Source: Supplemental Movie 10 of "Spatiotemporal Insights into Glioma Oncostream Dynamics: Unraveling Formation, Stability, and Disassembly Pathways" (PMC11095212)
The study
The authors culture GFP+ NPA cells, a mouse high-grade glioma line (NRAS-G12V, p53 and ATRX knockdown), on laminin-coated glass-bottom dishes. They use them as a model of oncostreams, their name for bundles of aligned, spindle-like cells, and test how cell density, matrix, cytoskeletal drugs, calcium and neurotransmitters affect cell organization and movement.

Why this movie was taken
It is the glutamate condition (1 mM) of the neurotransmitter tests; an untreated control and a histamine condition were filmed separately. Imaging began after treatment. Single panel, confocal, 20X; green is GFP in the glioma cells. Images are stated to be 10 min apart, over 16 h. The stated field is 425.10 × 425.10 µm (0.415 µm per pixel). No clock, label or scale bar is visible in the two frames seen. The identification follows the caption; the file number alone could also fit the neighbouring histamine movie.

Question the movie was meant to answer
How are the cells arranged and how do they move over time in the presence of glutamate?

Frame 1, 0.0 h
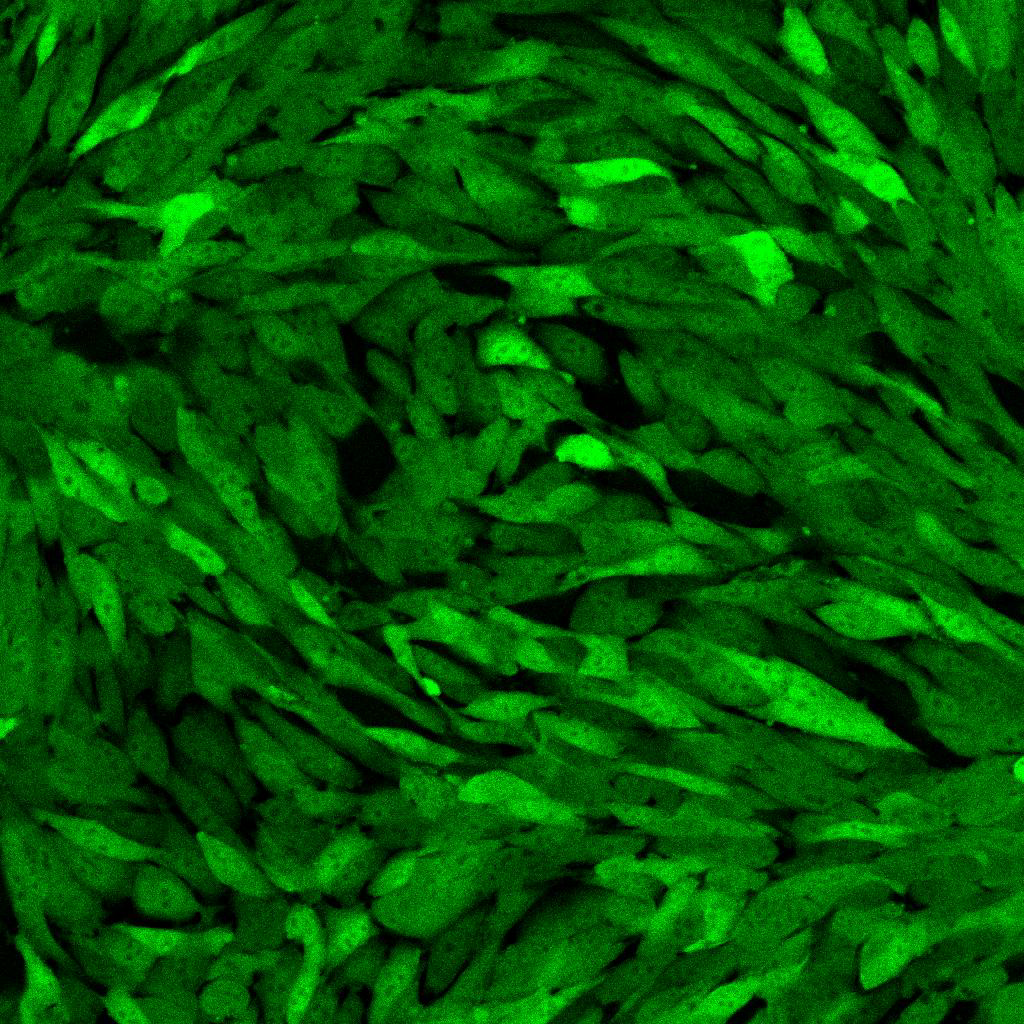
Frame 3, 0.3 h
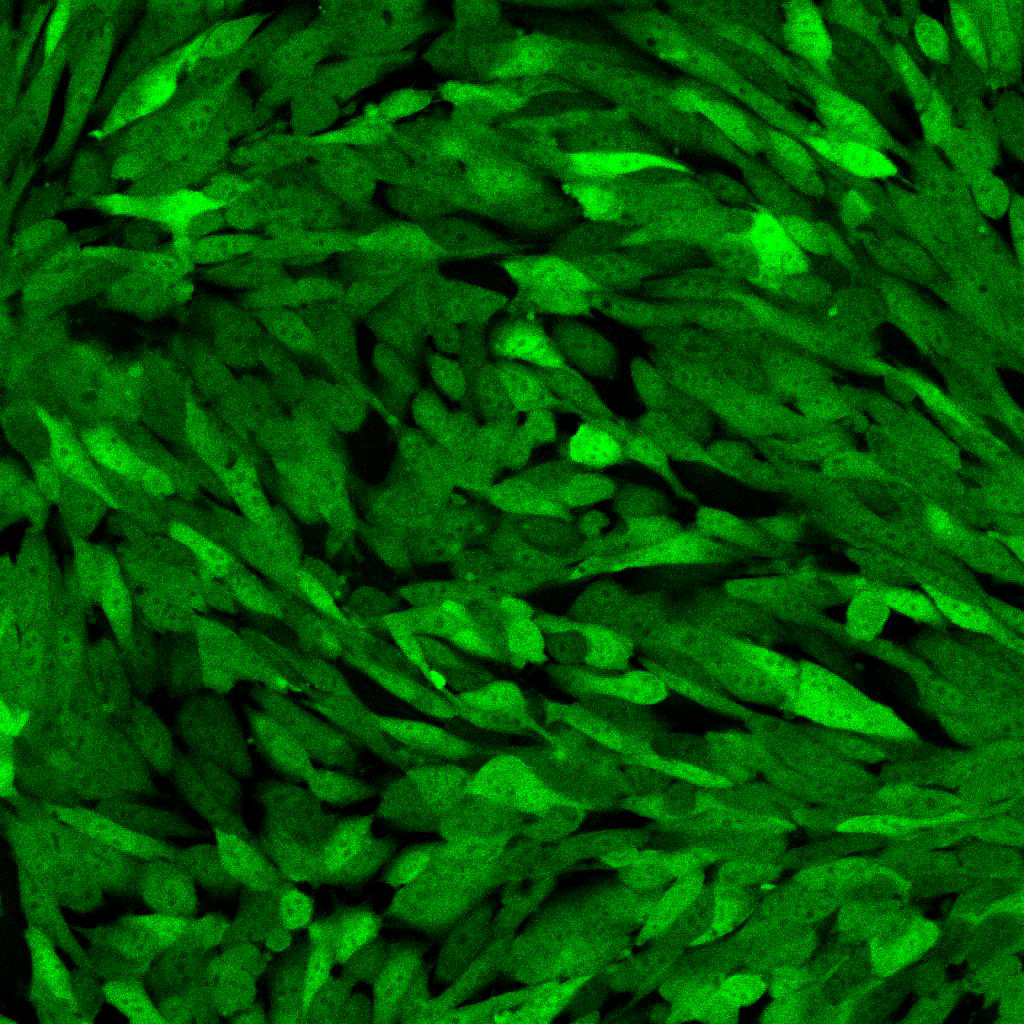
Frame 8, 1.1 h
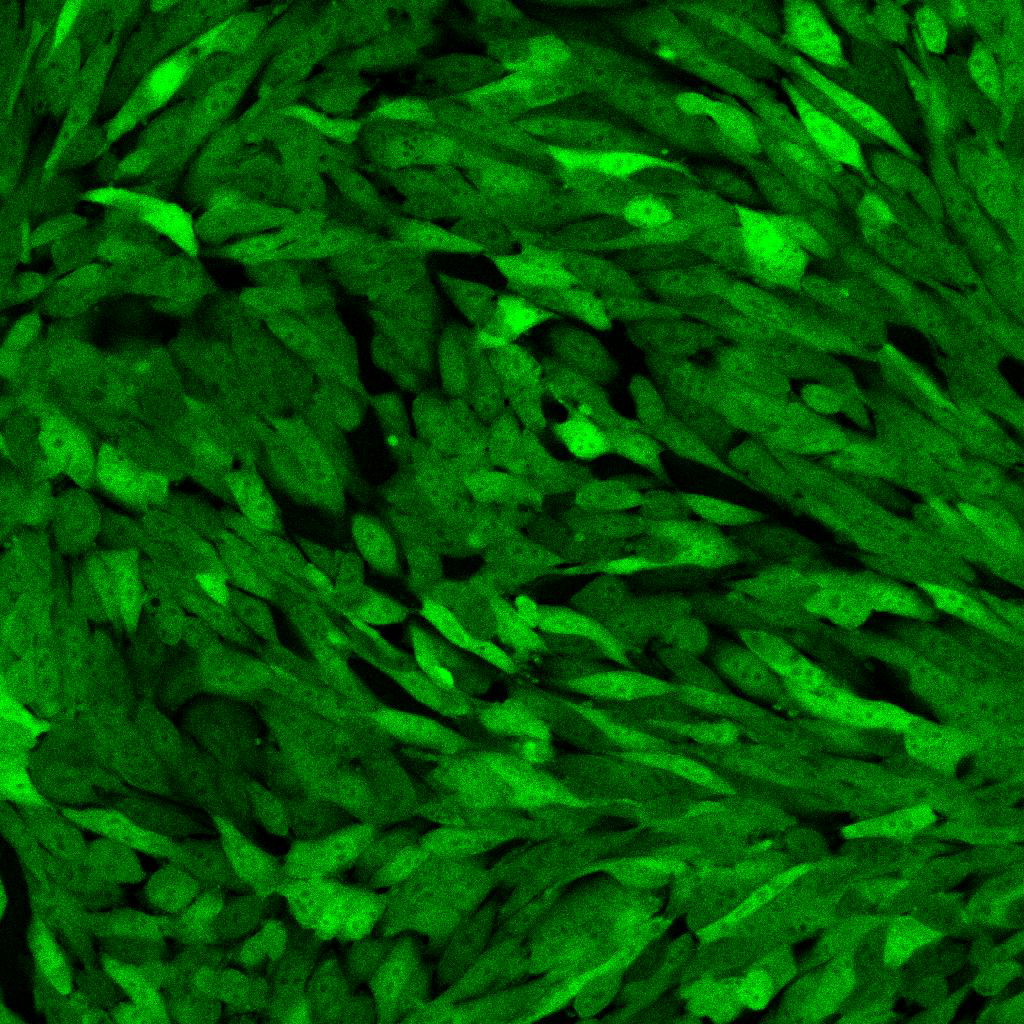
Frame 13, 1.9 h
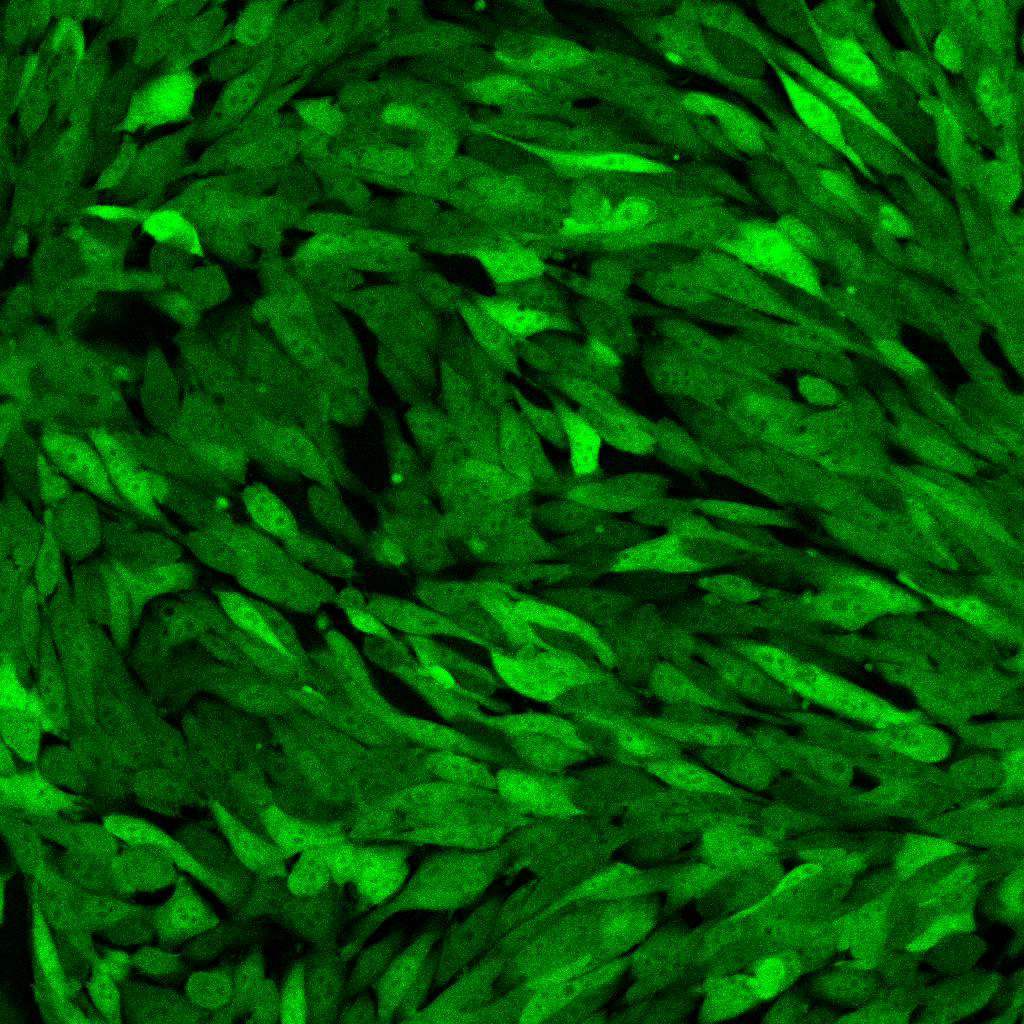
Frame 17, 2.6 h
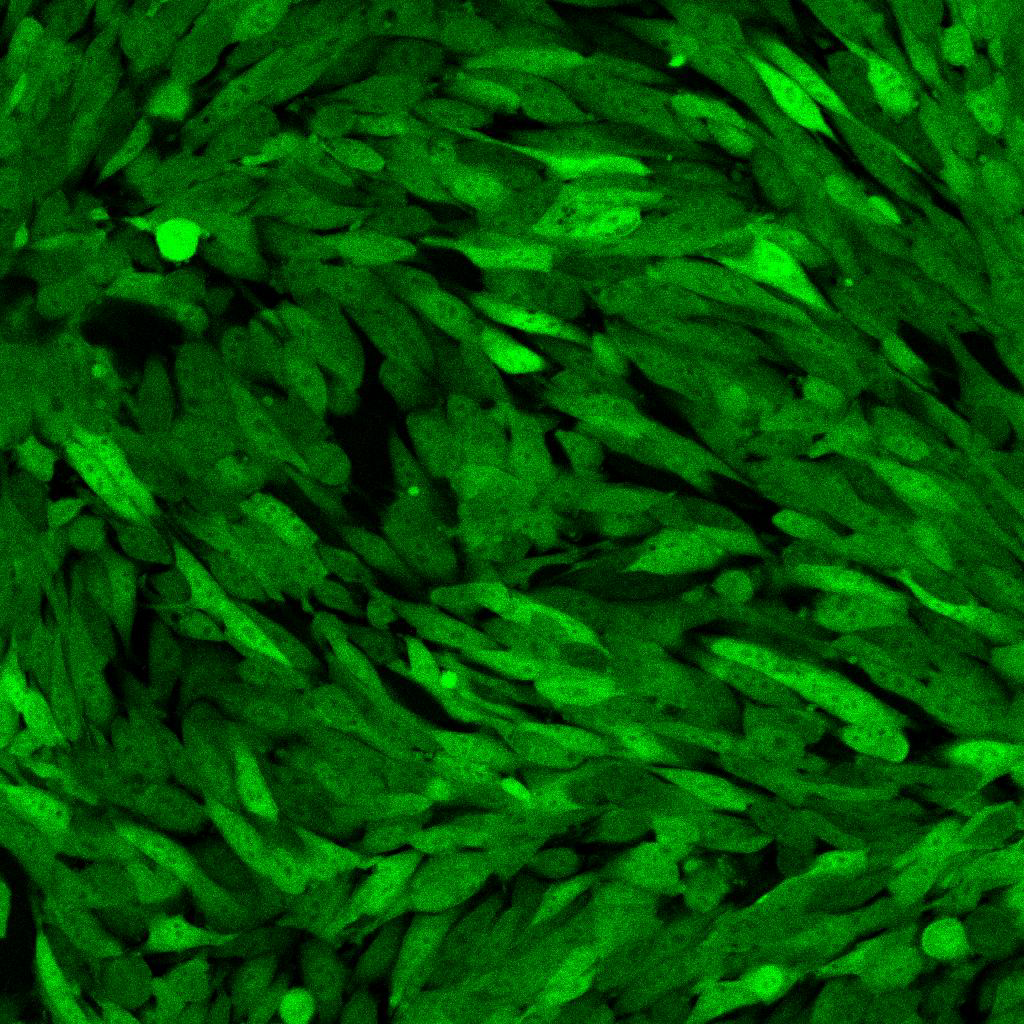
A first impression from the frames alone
A bright round body marks the later collapse site from the first frame. Frames: a small, very bright round knob sits at the tip of a narrow spindle at 0.0 h. A similar body is seen in every close-up to 3.2 h, staying within a few µm while neighbours slide past. Paired bright bodies and fragments then occupy nearly the same place to about 6.3 h. Note 5 read the knob at 3.2 h as a bleb or retracting membrane, but a body present for more than 3 h fits a short-lived bleb poorly. Inference: an apoptotic body, corpse or anchored remnant may have been there first. The spindle that collapses near 4.0 h may have been stuck to it, engulfing it or dying beside it. Local death might then be seeded by an older dead cell rather than arise independently.

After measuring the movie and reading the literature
A bright speck drifts near a dying cell
In a crowded dish of mouse brain-tumour cells, one bright speck about 6 µm wide can be followed for three hours before a cell roughly 25 µm away collapses, but such specks are also seen in untreated cells and we found no good evidence that they trigger nearby deaths.

First, the limits. There is no death marker or z-stack, and the association test was not repeated on hand-curated deaths. What is seen is one bright body and one nearby collapse; any cause is untested.

A small, very bright body sits on the neck of a glioma spindle at the start. The first reader proposed an old corpse that led to the death of a spindle near 4 h.

The body is in 20 of 20 frames from 1 to 20, about three hours, 5.0-7.6 µm across and close to the display ceiling. That is long for a bleb. Early on it looks like a knob of the spindle, so a varicosity remains possible; by frames 16-18 it is rounder and looks separate. It is not a fixed landmark: it steps about 3 px per frame, as its neighbours do, and travels about 12 µm while the local flow adds up to about 18 µm.

Continuity then fails. At frame 21 it becomes two pieces; by frames 23-24 only a 2.6 µm speck and a dim blob 12 µm away remain. A second bright body grows there from frame 25 and lasts to about frame 36. One plane cannot say whether it is the same object.

The clear collapse is a different cell. Its bright core shrinks from 352 to 46 µm2 over frames 24-27, its edge 23-34 µm from the tracked body, without visible contact. The one cell that does touch the second body stays spread.

Is collapse commoner beside such bodies? Here 4 of 18 collapse-like events had a prior body within 30 µm, against 3.0 expected (p=0.34); untreated Movie 8 gave 3 of 15 against 1.9 (p=0.30). Against my reading, histamine Movie 11 gave 2 of 2 (p=0.01), on two events. Starting from bodies, 3 of 20 preceded a nearby event here, at the 95th percentile of chance, one being this site itself; 0 of 11 and 0 of 7 did elsewhere. Power was 0.88 for a three-fold effect here but 0.39 for two-fold, and some detected 'collapses' are living cells.

Long-lived bright bodies occur in all 3 other movies opened, 2 of them untreated. The best explanation, inferred, is drifting debris and an unrelated death, at about 60%.

The paper does not discuss these bodies; Fig 10 shows this field, with motility and bulk survival. Spread of death between neighbours is already shown for ferroptosis and TNF-driven apoptosis, and lingering debris is a known nuisance. Nothing new is established.

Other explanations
1. Attached varicosity or swollen neck of a living spindle, pinched off or retracted at about frame 21 (25%). For: continuity with the spindle and elongated shape in frames 1-15. Against: round and apparently separate in frames 16-20, bright speck left behind.
2. A and B are unrelated: A breaks up or leaves the plane, and B is a new corpse or fragment, perhaps from the spindle leg that vanishes between frames 21 and 22 (about even odds against continuity; compatible with either identity of A). For: 12 µm jump and dim gap at frames 22-24. Against: two pieces are already visible at frame 21, which could lead to the two bodies at frame 25.
3. An older corpse seeded the later death (about 5%). For: proximity of 23-34 µm; Movie 11's 2 of 2; the borderline 3 of 20 here. Against: no contact seen with the collapsing cell, the cell touching B stays spread, event-based tests null here and in Movie 8. Untested: any causal link.
4. Splice, drift or focus artefact (under 5%). Against: whole-field shifts are small after frame 3, with no jump in frame differences or sharpness at frames 20-25. Display saturation does prevent comparison of true brightness.

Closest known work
Nearest: PMC11947162 (opened, passages): single induced ferroptotic HeLa cells kill adjacent bystanders at about one cell diameter (~23 µm); the passages say this spread is specific to ferroptosis, with a light-driven apoptosis construct as comparison. Same: the question and the distance scale. Differs: induced death with markers and statistics.
PMC3779319 (opened, passages): apoptosis-induced apoptosis through TNF/Eiger-JNK in fly discs, and TNF in mouse hair follicle. Same: dying cells inducing further deaths. Differs: tissue, strong induction, caspase evidence.
PMC12247727 (opened, passages): glioma cultures with a caspase-3 reporter; apoptosis signal up about 30% at -1/2 alignment defects and down about 33% at heads of +1/2 defects. Same: spatial pattern of death in aligned glioma cultures. Differs: tied to alignment, not to corpses.
PMC10948145 (opened, passages): live-imaging detection of apoptosis; notes that debris accumulates and complicates finding new events, and that apoptotic cells are moved by passive transport. Same: lingering debris. Differs: not glioma, no seeding.
PMC11639682 (abstract only): ferroptotic trigger waves over millimetres.
Left as new: nothing established; only that one such body was followed for 3 h in this glioma line.

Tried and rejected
Continuous track from frame 1 to 40: needed manual re-seeding at frames 19-29 and fails at 21-24. Anchoring of the body: rejected by local flow, though it lags the flow (12 against 18 µm). Body-to-collapse enrichment: event-based test null here and in Movie 8; body-based test borderline here (3 of 20, at the 95th percentile) and 0 of 11, 0 of 7 elsewhere; both underpowered for two-fold effects. Movie 11's 2 of 2, p=0.01, goes against my reading but rests on two events. Glutamate-specific debris: rejected as exclusive, since bodies are also in untreated Movies 8 and 14; relative rates not compared. Not run: enrichment in Movie 14, whose frames are visibly blocky and rich in debris; any test on hand-curated deaths; Movie 9.

